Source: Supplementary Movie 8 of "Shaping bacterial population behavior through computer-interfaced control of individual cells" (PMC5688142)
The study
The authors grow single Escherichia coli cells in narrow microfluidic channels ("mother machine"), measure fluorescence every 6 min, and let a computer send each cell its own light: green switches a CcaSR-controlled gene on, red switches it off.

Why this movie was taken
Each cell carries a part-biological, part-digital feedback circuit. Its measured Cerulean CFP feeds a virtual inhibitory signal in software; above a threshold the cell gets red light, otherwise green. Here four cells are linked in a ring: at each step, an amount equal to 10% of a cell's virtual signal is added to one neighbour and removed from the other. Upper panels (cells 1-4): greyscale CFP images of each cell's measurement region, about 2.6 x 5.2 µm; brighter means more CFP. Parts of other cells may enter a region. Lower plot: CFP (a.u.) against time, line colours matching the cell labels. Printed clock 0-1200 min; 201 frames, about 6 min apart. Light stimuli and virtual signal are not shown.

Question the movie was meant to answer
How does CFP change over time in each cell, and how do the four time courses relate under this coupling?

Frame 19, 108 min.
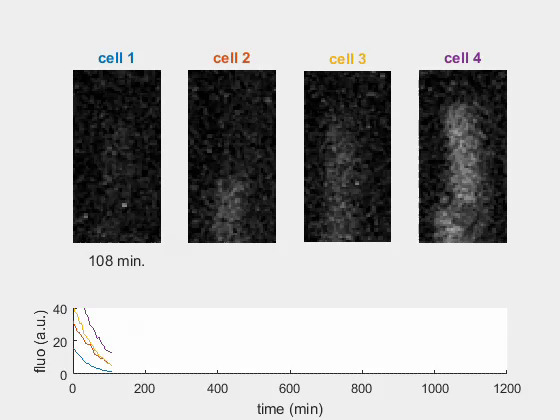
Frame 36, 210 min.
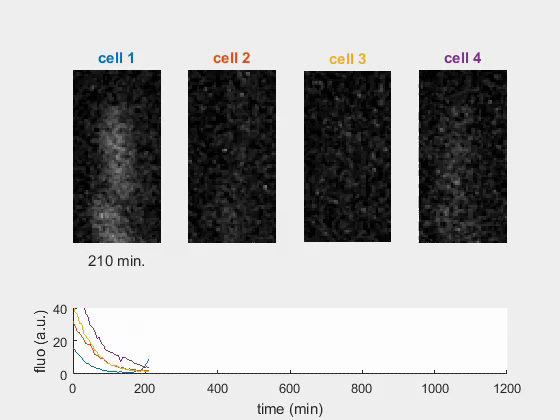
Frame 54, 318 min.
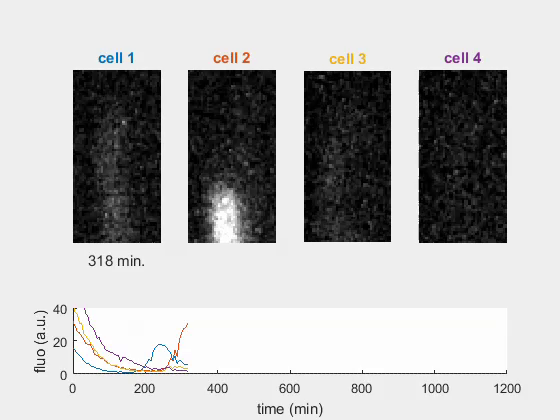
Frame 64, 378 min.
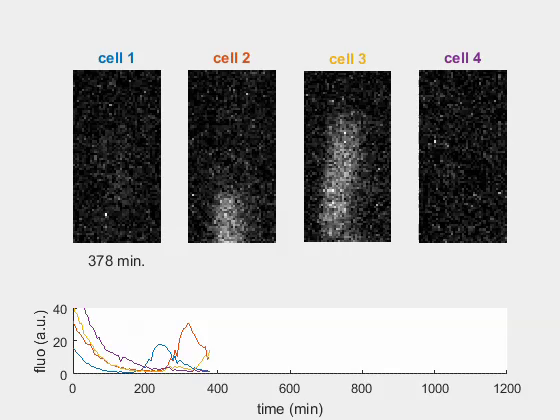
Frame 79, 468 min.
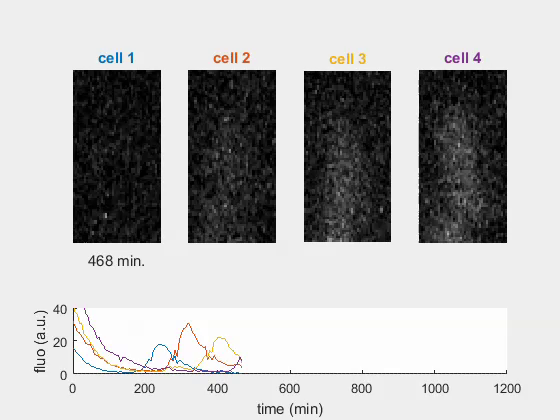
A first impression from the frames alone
Cell 3 begins to fire alongside cell 2, aborts, then fires a quarter cycle later. Seen: cells 2 and 3 reach similarly low CFP and both begin to rise near 250 min. Cell 2 climbs to about 31, while cell 3 stops near 4-5, slips back and rises again only from about 340 min. Later rounds show no comparable cell 3 false start. Inference: this may be the moment the ring sorts two nearly synchronous neighbours, with the coupling cutting short one pulse and setting the order. It would be stronger evidence of active phase repair than the later regular spacing. A brief threshold crossing by noise in cell 3 alone is the alternative.

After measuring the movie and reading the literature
One cell's weak early pulse before its turn
In one ring of four computer-linked bacteria, the third cell gave a weak pulse alongside its neighbour and a full pulse about two hours later; the pulses are seen, and a reconstruction of the unshown software signal suggests, but does not prove, that its neighbours shortened the first a little and brought the second forward.

Each bacterium makes CFP, software turns CFP into a virtual inhibitor S, and S above 60 earns red light. Four cells share S in a ring. Did cell 3 begin to fire with cell 2, stop and fire later, and did the coupling do that?

Seen: yes, once. Cell 3 rises from about 1 to 4-5 a.u. between 252 and 264 min, stays near 3-4 to 300, falls to 1-2 at 330, then reaches 22-23 at about 405, while cell 2 rises from 252 to about 30 near 315 min. The glow is cell-shaped. It happened before 1 of cell 3's full pulses and not before the other 2.

Untested: the cause. Light and S are not shown and no coupling-off rerun exists. I rebuilt S from measured CFP and the published rule. The printed matrix predicts CFP production (correlation 0.83 with the disputed stretch left out); its transpose fails (-0.32), as do other ring orders. Thus the previous cell's signal is subtracted and the next cell's added. An uncoupled reconstruction does worse (0.58) but also precedes all 11 full pulses.

In 12 of 12 variants with a baseline shift up to 0.5 a.u., cell 3's first green window ended at 246-264 min with its own signal still below threshold; cell 4's contribution and cell 2's fading subtraction made up the difference. With larger upward shifts the window disappears in 7 of 8 variants. Cell 2's signal was near its trough then, so cell 2's pulse was not the brake, contrary to the simplest form of the first idea. That pulse then pushed cell 3's signal below zero and released the full pulse. In a model fitted without this stretch, isolating cell 3 delays its second pulse by 60-78 min in 4 of 4 variants, but raises the first only from 5-7 to 7.5-9.5. In the other two asymmetric groups, 6 of 6 short gaps end with a pulse about 80-120 min after the previous cell's peak; this was read by eye with a window chosen afterwards.

The model misses sizes: it overshoots the bump, and makes the full pulse too small and 24-54 min late. Uncoupled cells also give weak pulses. Low responsiveness in cell 3 is the likelier main reason for the small size; coupling more likely shaped the timing.

The paper plots the event and marks it as a peak (Fig. 5g, Supplementary Fig. 5d) without discussing it. It is a start-up transient of a designed rule; only its decomposition is added here. The saved S and light logs would settle it.

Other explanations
1) Own feedback plus low responsiveness in cell 3, coupling a minor factor in the size. For: held-out model with coupling still overshoots (5.1-7.2 against 4-5); isolated-cell first peaks are only 7.5-9.5; open-loop held-out prediction 7-10; uncoupled cells give weak pulses (Movie 5 cells 2 and 4, 0.31-0.32 of median) and Supp. Fig. 5a bottom row cell 3 is weak at about 285 then larger at about 440 min; own S reaches 60 by 276-300 min in 8 of 12 variants. Against: own S under 60 when red returns, 12 of 12. As main cause of the size 0.6; as a full account including the early second pulse 0.2. 
2) Cell 2's pulse suppressing cell 3. Against: needs the opposite sign (-0.32; 2 of 11 pulses) and cell 2's S is near its trough when red returns. 0.05. 
3) Brief noise crossing. For: the margin is shallow and vanishes at baseline +1.0 in 3 of 4 variants. Against: windows of 30-96 min in 12 of 12 variants within +-0.5. 0.1. 
4) Imaging artefact or intruding neighbour. Against: body in cell 3's usual place over about 10 frames. Under 0.02.

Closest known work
Nearest: PMC5688142 (source, opened): same trace with the bump marked as a peak, and the rule that explains it; left as new is only the decomposition of S3 at this event. 
PMC7069979 (opened at passages): optogenetically emulated signalling between yeast; transient local patterns before settling, but lateral-inhibition checkerboards, not oscillators or aborted pulses. 
PMC11479589 (opened at passages): optorepressilator in E. coli, phase reset, delayed or advanced by external light, not by neighbours. 
PMC2880078 (opened at passages): theory of repressor rings with travelling waves and long transients; simulation. 
PMC5491139, PMC7509427 (search openings only): coupled synthetic oscillators; not checked for false starts.

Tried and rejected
Measurements against my reading: model overshoots the bump and undershoots and delays the full pulse; uncoupled reconstruction also precedes 11 of 11 pulses (34); first green window vanishes in 7 of 8 variants at baseline +1.0 or more (34); coupling-off lowers the first peak only modestly (34); weak pulses occur uncoupled (18, 29); in the whole-movie fit cell 4's peak also came 30-48 min late (24). Withdrawn: the 126 min gap as a signature of coupling. It is 126-138 min with smoothing, the comparison movies' minimum is 144, and Supplementary Fig. 5a (uncoupled) has a gap of about 135 min by eye (18). Withdrawn: 'every calibration variant gives a green window' and a delay of 50-90 min on isolation (held-out fit: 60-78). 
Analysis errors corrected: first crop included the grey border and hue-only tracing confused cells 2 and 3 (redone in 15, 16). The decomposition printed in a check uses the rejected sign; superseded by 20, 24, 34. Clipping S at zero changed little (19).

